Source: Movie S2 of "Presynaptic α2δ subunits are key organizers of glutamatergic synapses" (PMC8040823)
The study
The authors culture mouse hippocampal neurons and remove the three brain isoforms of α2δ, an auxiliary subunit of voltage-gated calcium channels, to test what α2δ does at synapses. Neurons from α2δ-2/α2δ-3 double-knockout mice are transfected with shRNA against α2δ-1 ("triple knockout/knockdown").

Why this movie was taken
It is one of a pair, with Movie S1 showing double-heterozygous control neurons. By file order and legend title this one shows triple knockout/knockdown neurons, although the legend body repeats the control wording, so the genotype is not fully certain. The grey signal is synGCaMP6f, a calcium sensor fused to the presynaptic protein synaptophysin (brighter when calcium rises), recorded from axonal varicosities. Three panels, left to right: field stimulation triggering 1, 3 or 10 action potentials (APs) at 50 Hz. Recorded at 50 frames per second, 60x objective, camera pixel 0.215 µm; no scale bar. On-screen labels show playback at 1x and at 0.25x speed, and "stimulation at time 1:00" (apparently 1 s on the clock, which does not run continuously through the file).

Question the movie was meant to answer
Does fluorescence in the varicosities change around stimulation, where, and does it differ between the three panels?

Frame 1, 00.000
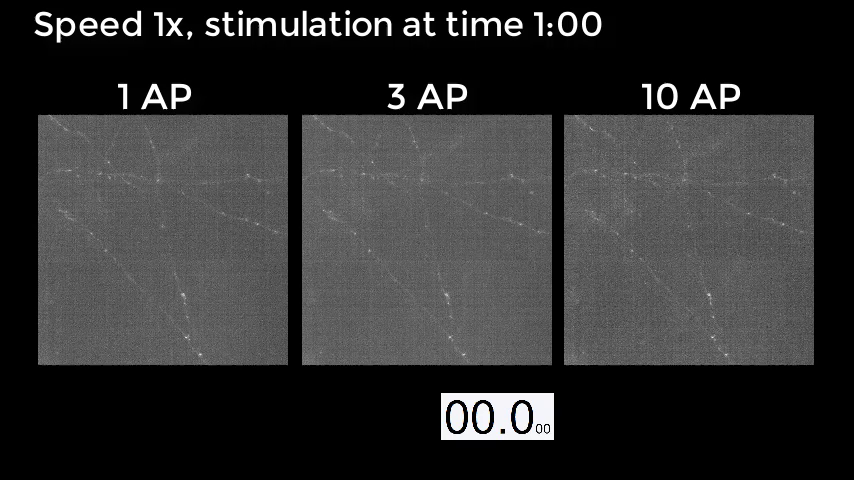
These are axons of cultured mouse hippocampal neurons, thin processes strung with varicosities, many of which are probably presynaptic boutons packed with synaptic vesicles. Synaptophysin is a vesicle protein, so it holds the synGCaMP6f sensor where transmitter release would occur. Normally an action potential depolarises each bouton and opens voltage-gated calcium channels, mainly P/Q- and N-type at such synapses. Calcium enters within milliseconds and triggers vesicle fusion, then is buffered and pumped out; GCaMP6f follows more slowly, over tens to hundreds of milliseconds. In other work, α2δ subunits promote the trafficking and surface expression of these channels. The experiment therefore asks whether boutons that probably lack all three neuronal isoforms (the legend leaves the genotype slightly uncertain) still admit calcium, and whether 1, 3 and 10 spikes give graded entry.

At clock zero, a second before the stimulus, the axons are at rest. The same branching pattern recurs in all three panels, so one set of boutons is apparently being tested three times, each serving as its own comparison. The varicosities show as faint beads barely above background, with a few brighter ones along the lower axon. A single frame cannot say whether those hold more sensor or more resting calcium; only a change at stimulation will report calcium entry.

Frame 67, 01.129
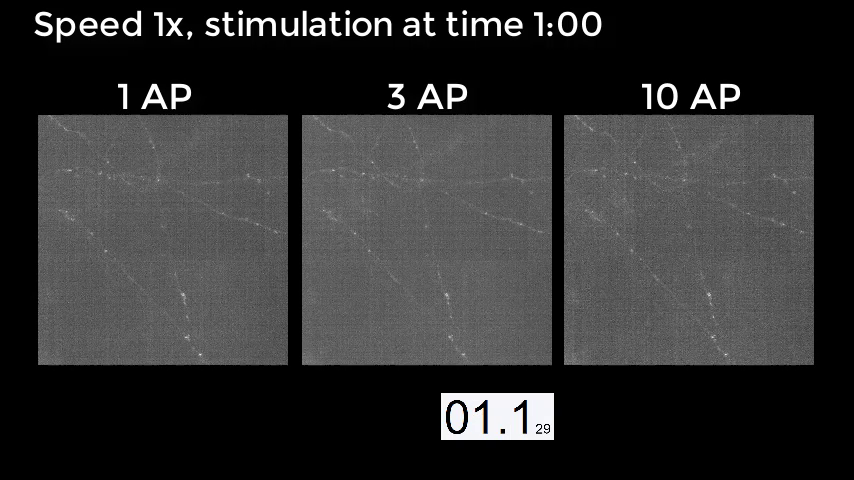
The boutons are still at rest. The clock has passed 1 s, but the stimulus marker has not appeared, and the axon images stayed frozen until the clock had already reached about 0.2 s. Roughly 0.9 s of recording has therefore played, so this stretch is probably all baseline and not a failed response. Over it the varicosities in all three panels neither rise nor drift, and averaged along the axons their brightness fluctuates by only 2 to 3%. That fluctuation is sensor and camera noise, and it sets the size a real calcium rise must exceed.

The brighter beads on the lower axon are equally bright throughout, so they do not mark evoked entry. No group of boutons brightens together, so there is no sign of a spontaneous burst. With the membrane at rest, voltage-gated channels should be mostly closed, and a quiet baseline cannot say how many the boutons retain. The test of the channels begins when spikes are delivered.

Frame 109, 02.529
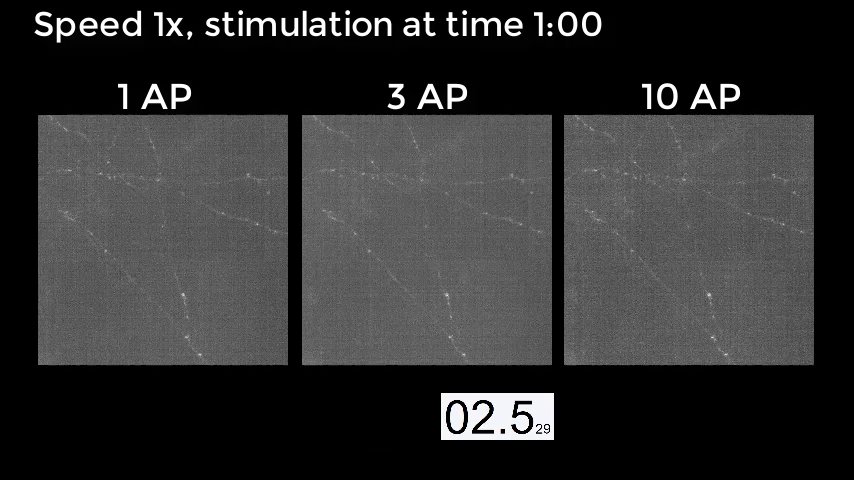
The boutons admit calcium, and the longest train drives by far the largest rise. The stimulus marker appears at clock 01.153; by 01.354 about two thirds of the varicosities, on several axons, have brightened in the 10 AP panel, by an average of almost 100% of their resting signal above the surroundings. The 3 AP panel shows a smaller but definite rise in roughly a quarter of them, strongest in the lower axon but also present on upper axons. After 1 AP the boutons' average does not move.

Boutons on separate axons rise at nearly the same moment, as expected if the field stimulus fires them together. Spikes 20 ms apart probably add calcium faster than boutons clear it, and GCaMP6f's cooperative binding exaggerates the difference, so a missing single-spike signal does not mean no entry. The 10 AP signal decays with a time constant of about 0.24 s by the clock and is near rest by about 02.053. In other cultures synGCaMP6f decay is about 0.28 s after one spike and is set largely by the sensor (PMC6477507), so this says little about extrusion. The rise takes under 0.1 s by the clock, too short for ten spikes at 50 Hz, so clock times are approximate.

If these are triple knockout/knockdown neurons, the axons still fire and some calcium channels remain functional, though residual α2δ-1 is possible. Judging any reduction requires the control movie.

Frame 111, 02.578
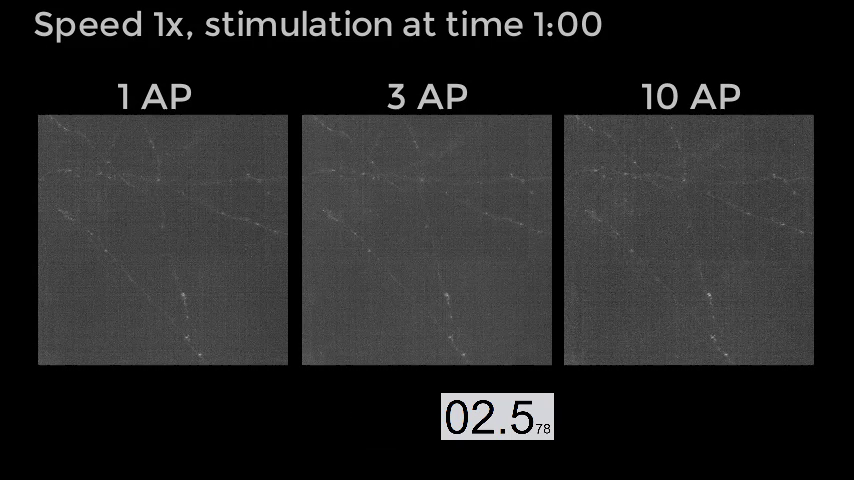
The boutons stay at rest over these 50 ms. All three panels dim together, but the labels and clock dim with them, so this is the film fading out, not calcium leaving the boutons.

Beneath the fade, the varicosities keep the same relative brightness along each axon, and the beads in the 10 AP panel no longer stand out from those in the 1 and 3 AP panels. More than a second after the 10 AP peak, then, the boutons show no lasting calcium load and no visible second rise. That fits channels that opened only during the spikes, with buffers and pumps (probably the plasma-membrane Ca²⁺-ATPase and Na⁺/Ca²⁺ exchange) then restoring the resting level, although small residual calcium could escape GCaMP6f. This first pass therefore ends with calcium entry that was brief and strongest after ten spikes; it cannot tell whether that entry is smaller than in control boutons.

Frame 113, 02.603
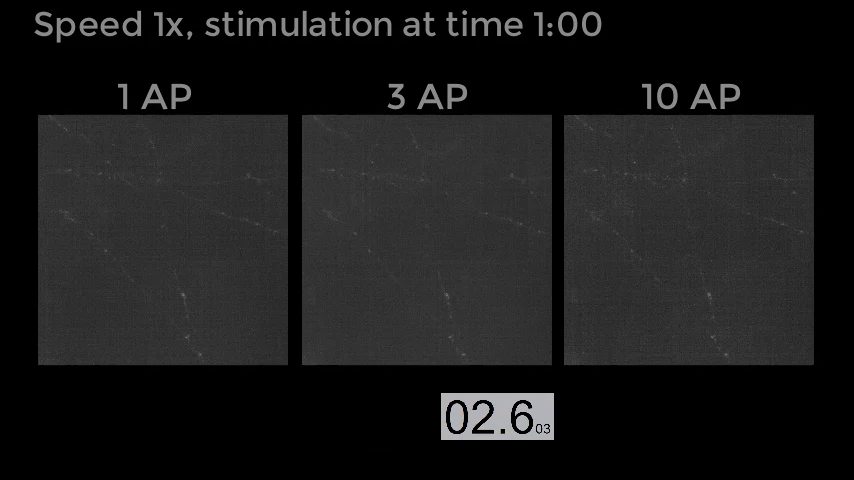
The boutons do nothing new over these 25 ms: they remain at rest, with no calcium rise in any panel. The further dimming is still the film's fade-out, since the lettering and clock darken with the axons, so it says nothing about calcium removal. Some of the faintest varicosities and the thin axon between them now sink into the noise, which reflects lost display contrast rather than boutons emptying.

What survives the fade is the resting pattern: the same beads on the lower axon stay brightest after 1, 3 and 10 spikes alike. Because that ranking was present before stimulation and outlasts the response, it probably reflects mostly how much synaptophysin-anchored sensor, and so perhaps how large a vesicle cluster, each bouton holds, although steady differences in resting calcium remain possible. Without another stimulus, these frames add no further test of the calcium channels.

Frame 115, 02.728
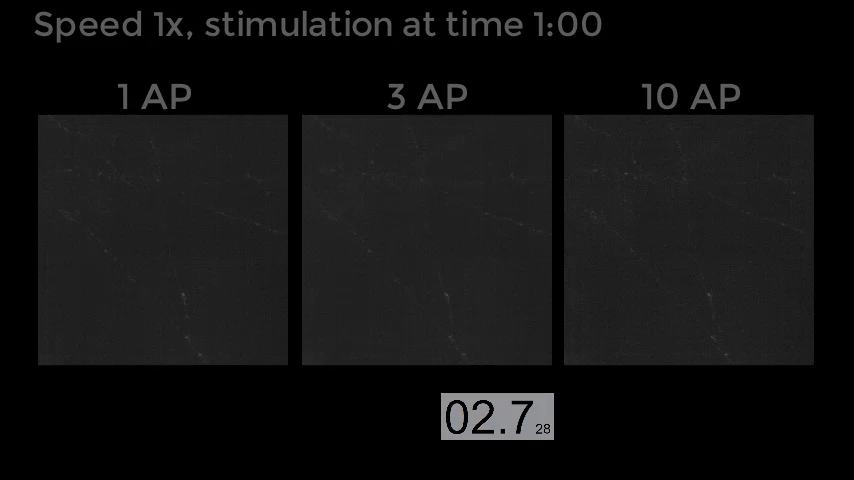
The boutons show no new calcium rise in any panel over these 125 ms. The continued dimming is still the fade-out, shared by lettering and clock, so it tells us nothing about calcium clearance.

The same few beads on the lower axon remain the most visible in all three panels, while fainter boutons on the upper axons drop toward the noise. No group of varicosities brightens together along an axon, as many did after ten spikes, so there is no sign that these axons fired a spontaneous burst. That modestly supports reading the earlier 10 AP rise as evoked by the stimulus rather than as chance network activity. Single spontaneous spikes cannot be excluded, because even the stimulated single spike gave nothing distinct from noise, and the fade lowers sensitivity further.

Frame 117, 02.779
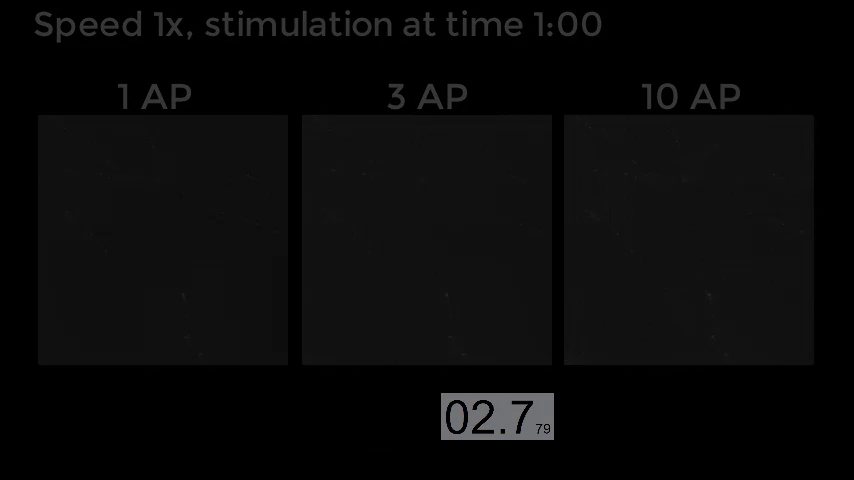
The boutons show no calcium event over these 50 ms, and from here the film can hardly report one. The steep dimming is the last of the fade-out, shared by lettering and clock. It and compression now erase most varicosities on the upper axons, so their disappearance means neither falling calcium nor lost vesicles.

Only the few brightest boutons on the lower axon remain readily visible, at matching positions after 1, 3 and 10 spikes. A strong, synchronous rise like the one after ten spikes might still show through, and none does, but a modest response like that after three spikes would be hidden. The absence of signal here therefore adds almost nothing about resting calcium or channel function. The evidence for calcium entry still rests on the earlier rises after ten and three spikes and their decay.

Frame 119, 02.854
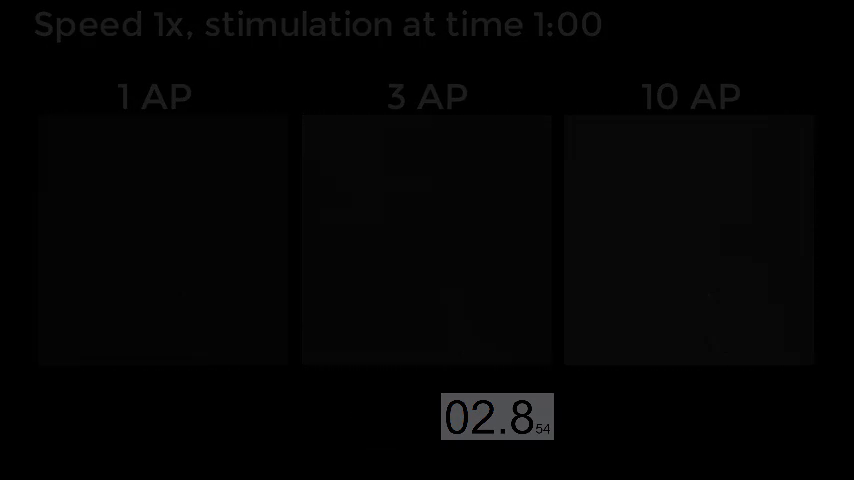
The boutons can no longer be read: the fade-out has taken even the brightest varicosities of the lower axon below visibility. They were still faintly detectable at clock 02.829 and are essentially gone by 02.854, while the lettering and clock darken with them, so this loss reports neither calcium clearance nor any change in the vesicle clusters holding the sensor. The 10 AP panel stays marginally lighter than the others, but as flat, blocky patches that do not follow axons or beads, so it is compression residue rather than calcium lingering after the longer train.

Even a rise as large as the earlier 10 AP response could now go unseen, so this interval says nothing about spontaneous firing or calcium channel function. The return of those boutons to near rest was already visible before the fade began, and that conclusion stands unchanged.

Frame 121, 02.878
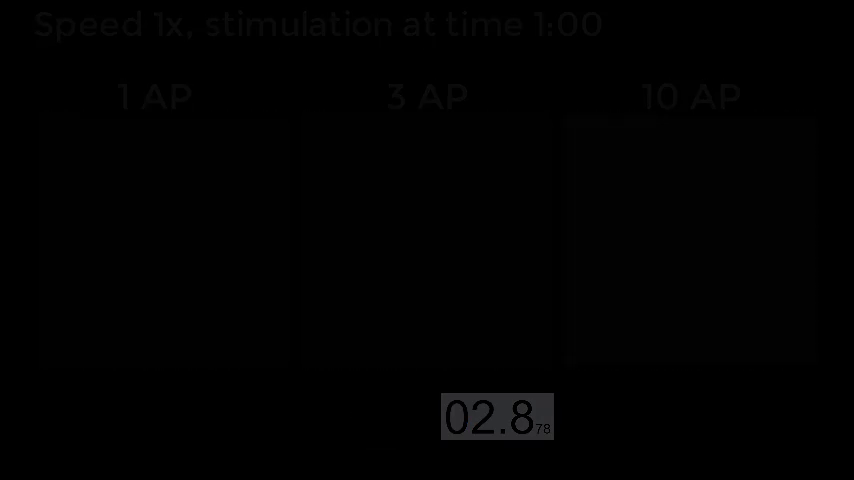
The boutons yield no reading over these 24 ms: no axon or varicosity can be made out in any panel, and the last dimming is shared by lettering and clock, so it is the end of the fade-out rather than a change in calcium. The slight extra lightness that the 10 AP panel kept at 02.854 has now almost gone along with everything else, which supports treating it as a display residue and not as calcium left behind by the longer train.

Nothing here alters the account from the first pass, in which ten spikes drove a clear, short-lived calcium rise, three a small but definite one, and one nothing distinct from noise. Whether the boutons' calcium entry is reduced by loss of α2δ still depends on the control movie.

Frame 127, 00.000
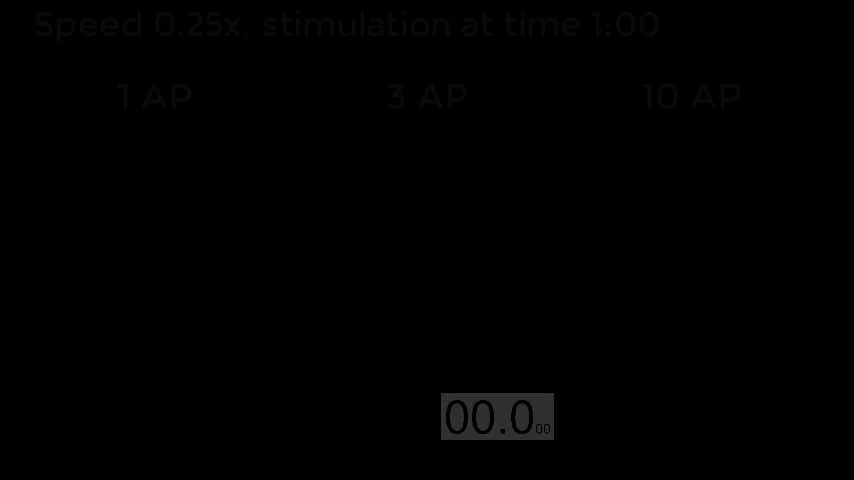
The boutons cannot be seen over this interval, so it carries no information about their calcium. The first pass ends in black, and the clock returns to 00.000 under a label reading 0.25x speed, while the panels are still dark. This reset is an edit between showings, not a new moment in the life of the axons. The replay is probably the same recording slowed down, so a rise seen again after ten spikes would not be an independent repeat of the experiment.

Slower playback would show the order of events better only if it includes images the first pass left out: whether boutons along an axon brighten together, as expected if a spike invades them all within milliseconds, or whether calcium builds up during the ten-spike train. The first pass changed image only about every 33 ms by its clock. If the replay just holds those images longer, it makes the response easier to watch without resolving it any more finely.

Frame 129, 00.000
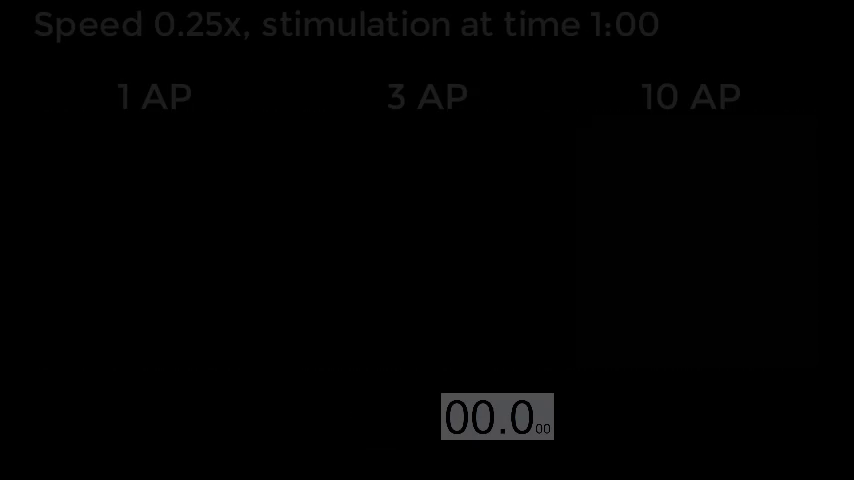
The boutons remain unreadable: the replay is only starting to fade in, with the lettering and clock box brightening while the clock holds at 00.000, and no axon or varicosity can yet be made out in any panel. The brightening is therefore an edit and reports no calcium entry.

The 10 AP panel lifts very slightly above black before the other two, as an even field without beads or axons. Because this comes before any stimulus, it cannot be evoked calcium. It is also unlikely to reflect a brighter recording, since the 10 AP background was no higher than the other two in the first pass; its fade-in probably just starts earlier. This matters for the replay: the 10 AP response should be judged by how far individual boutons rise above their own resting level and their surrounding axon, not by how bright the panels look side by side.

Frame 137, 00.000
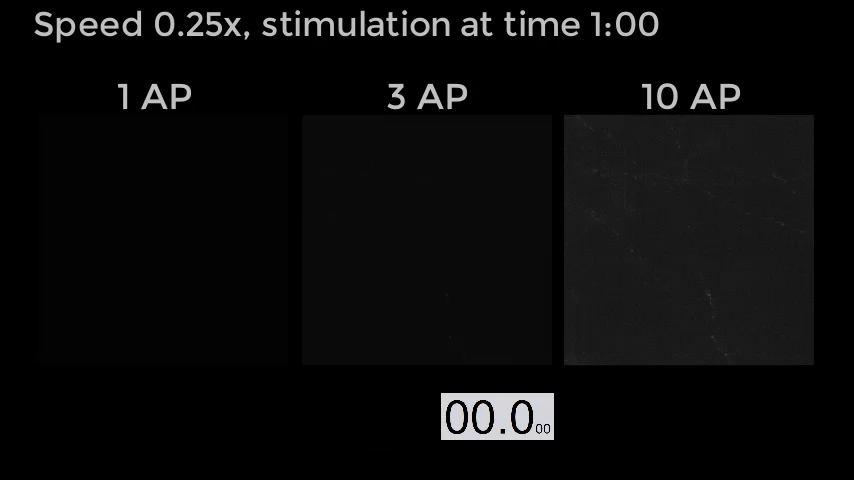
The boutons are coming back into view at rest, not responding: the clock still reads 00.000, so the panels are brightening through the fade-in rather than through calcium entry. The 10 AP panel shows its varicosities first, with beads along the upper axons and the brighter boutons of the lower axon at the positions they held in the first pass. In the 3 AP panel only a trace of those lower boutons has emerged, and in the 1 AP panel none.

This 10-then-3-then-1 order mimics a graded response, but it precedes any spike and whole panels lift together, background included. The panels are therefore probably being faded in one after another. The return of the same bouton pattern supports this being the same recording. Resting levels cannot be compared between panels until the fade ends.

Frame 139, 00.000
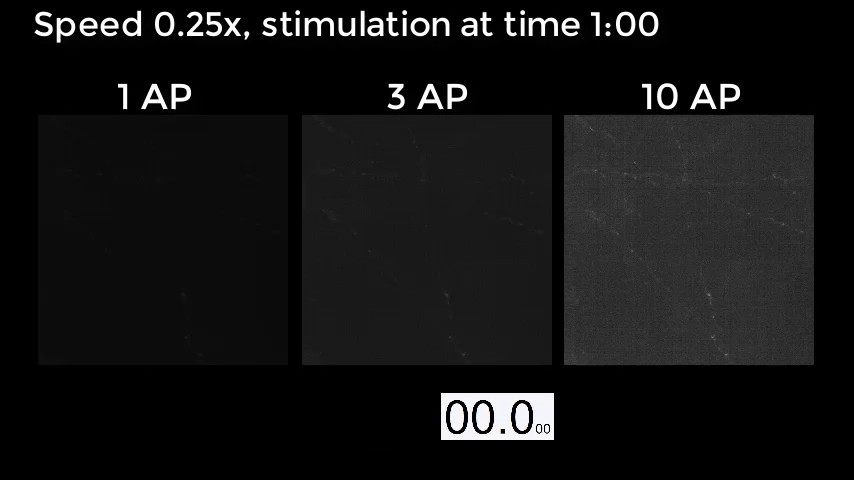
The boutons are still at rest, and nothing here reports calcium entry: the clock holds at 00.000, and background and varicosities brighten together. The lower-axon boutons have now surfaced in the 1 AP panel too, with the upper axons barely traceable, while the 3 AP panel shows about what the 10 AP panel showed a moment ago. The panels thus seem to follow the same fade-in with staggered starts, which strengthens the editing explanation.

In the 10 AP panel, beads along the upper and lower axons keep their positions and ranking from the first pass, with the lower-axon boutons brightest before any spike. That again fits a stable difference in sensor content, probably reflecting vesicle cluster size, rather than activity. The lettering is already at full brightness while the panels lag, so a fair resting baseline for comparing 1, 3 and 10 spikes is not yet available.

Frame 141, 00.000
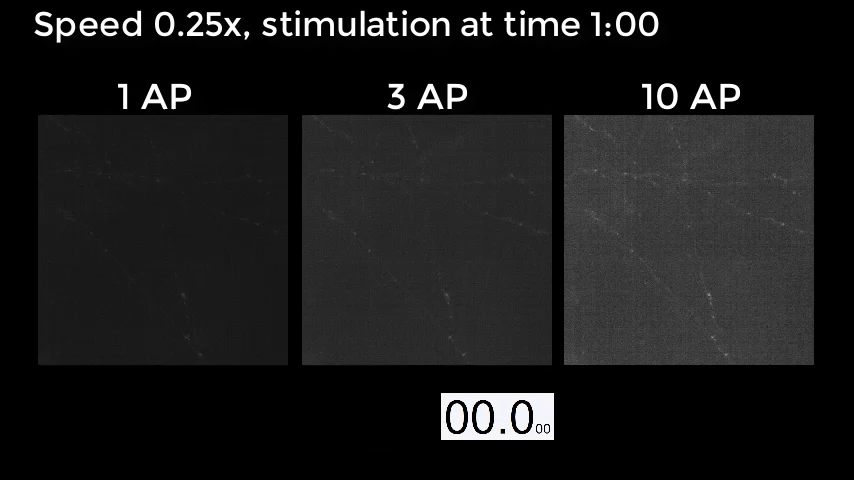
The boutons remain at rest: the clock still holds at 00.000, and background and beads lift together in every panel, so this is still the fade-in and not calcium entry.

Enough has now surfaced to match the axons across the three panels. The 1 AP panel shows the upper axons and the lower-axon boutons in the arrangement seen in the 3 and 10 AP panels, which supports one set of boutons having been tested three times. Their varicosities keep their places from one recording to the next, so the sensor-bearing vesicle clusters apparently stayed put between trials. Differences after stimulation should therefore reflect mainly spike number, although trial order, bleaching or incomplete recovery could contribute.

The axon between beads stays much dimmer than the beads, as expected if synaptophysin concentrates the sensor in boutons. The 1 and 3 AP panels still lag, so resting levels cannot yet be compared.

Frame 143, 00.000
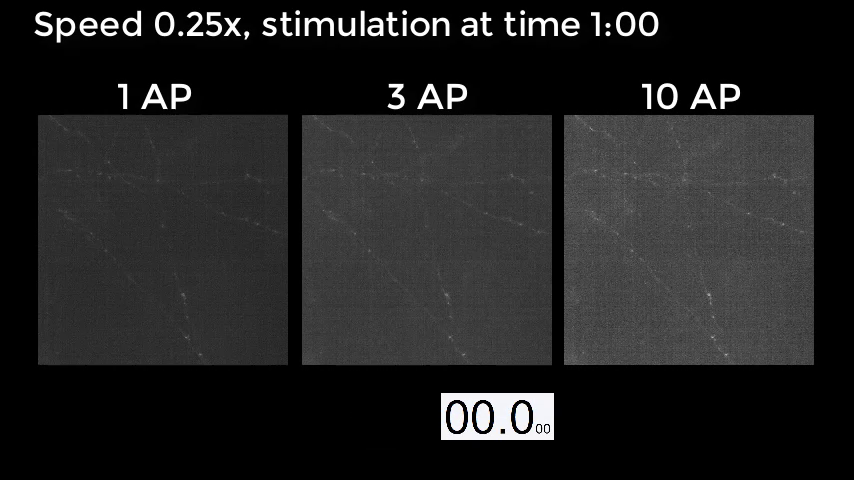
The boutons are still at rest: the clock remains at 00.000, and beads and background brighten together in all three panels, more in the 1 and 3 AP panels than in the 10 AP panel. The panels are converging as staggered fade-ins should, so their brightness differences still say nothing about calcium.

The 1 AP panel now shows several axons crossing the field, each strung with varicosities at the positions seen in the other two trials. Only neurons that took up the sensor construct are visible, so these are probably branches of one or a few transfected cells among many unlabelled ones. That matters for the coming stimulus. Branches of one arbor should be invaded by the same spike within milliseconds, too fast to separate when the film changes image only about every 33 ms by its clock, whereas axons of different neurons could fail independently. If one axon stays silent while its neighbours brighten, failed firing would have to be considered alongside weak calcium channels.

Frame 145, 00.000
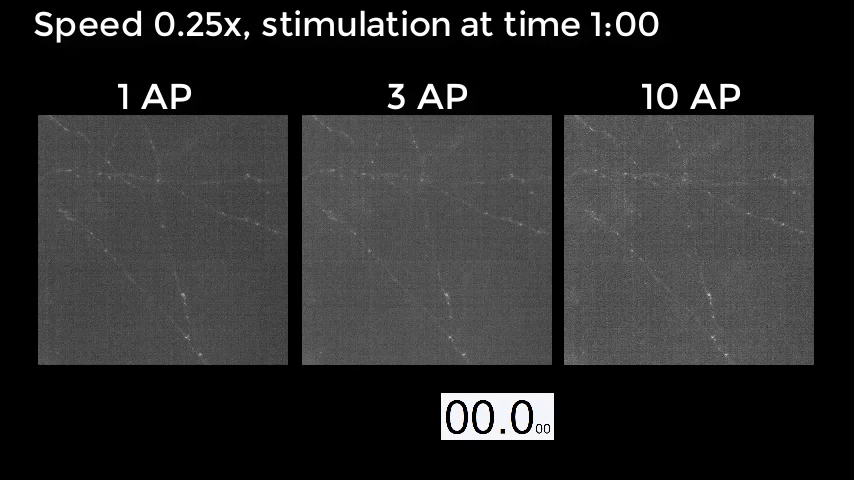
The boutons are still at rest: the clock holds at 00.000, and background and beads rise together, mostly in the 1 AP panel, so this is the end of the staggered fade-in and not calcium entry. The three panels now look nearly alike, with the same varicosities standing out along the same axons. This confirms that the earlier 10-then-3-then-1 order was editing, and gives an almost fair resting baseline. No trial starts with boutons obviously brighter than in the others, so there is no sign of calcium left over from a previous train, although display scaling could hide a small difference.

The beads are probably faint partly because much of the sensor is calcium-free. Resting presynaptic calcium is commonly put at roughly 50–100 nM, while purified GCaMP6f is half-saturated at about 220 nM at 20 °C but 88 nM at 37 °C, with a Hill coefficient of about 2–3 (PMC5138832). How far rest lies below half-saturation here thus depends on recording temperature, which is not given. The steep binding also means a small single-spike entry could produce little signal.

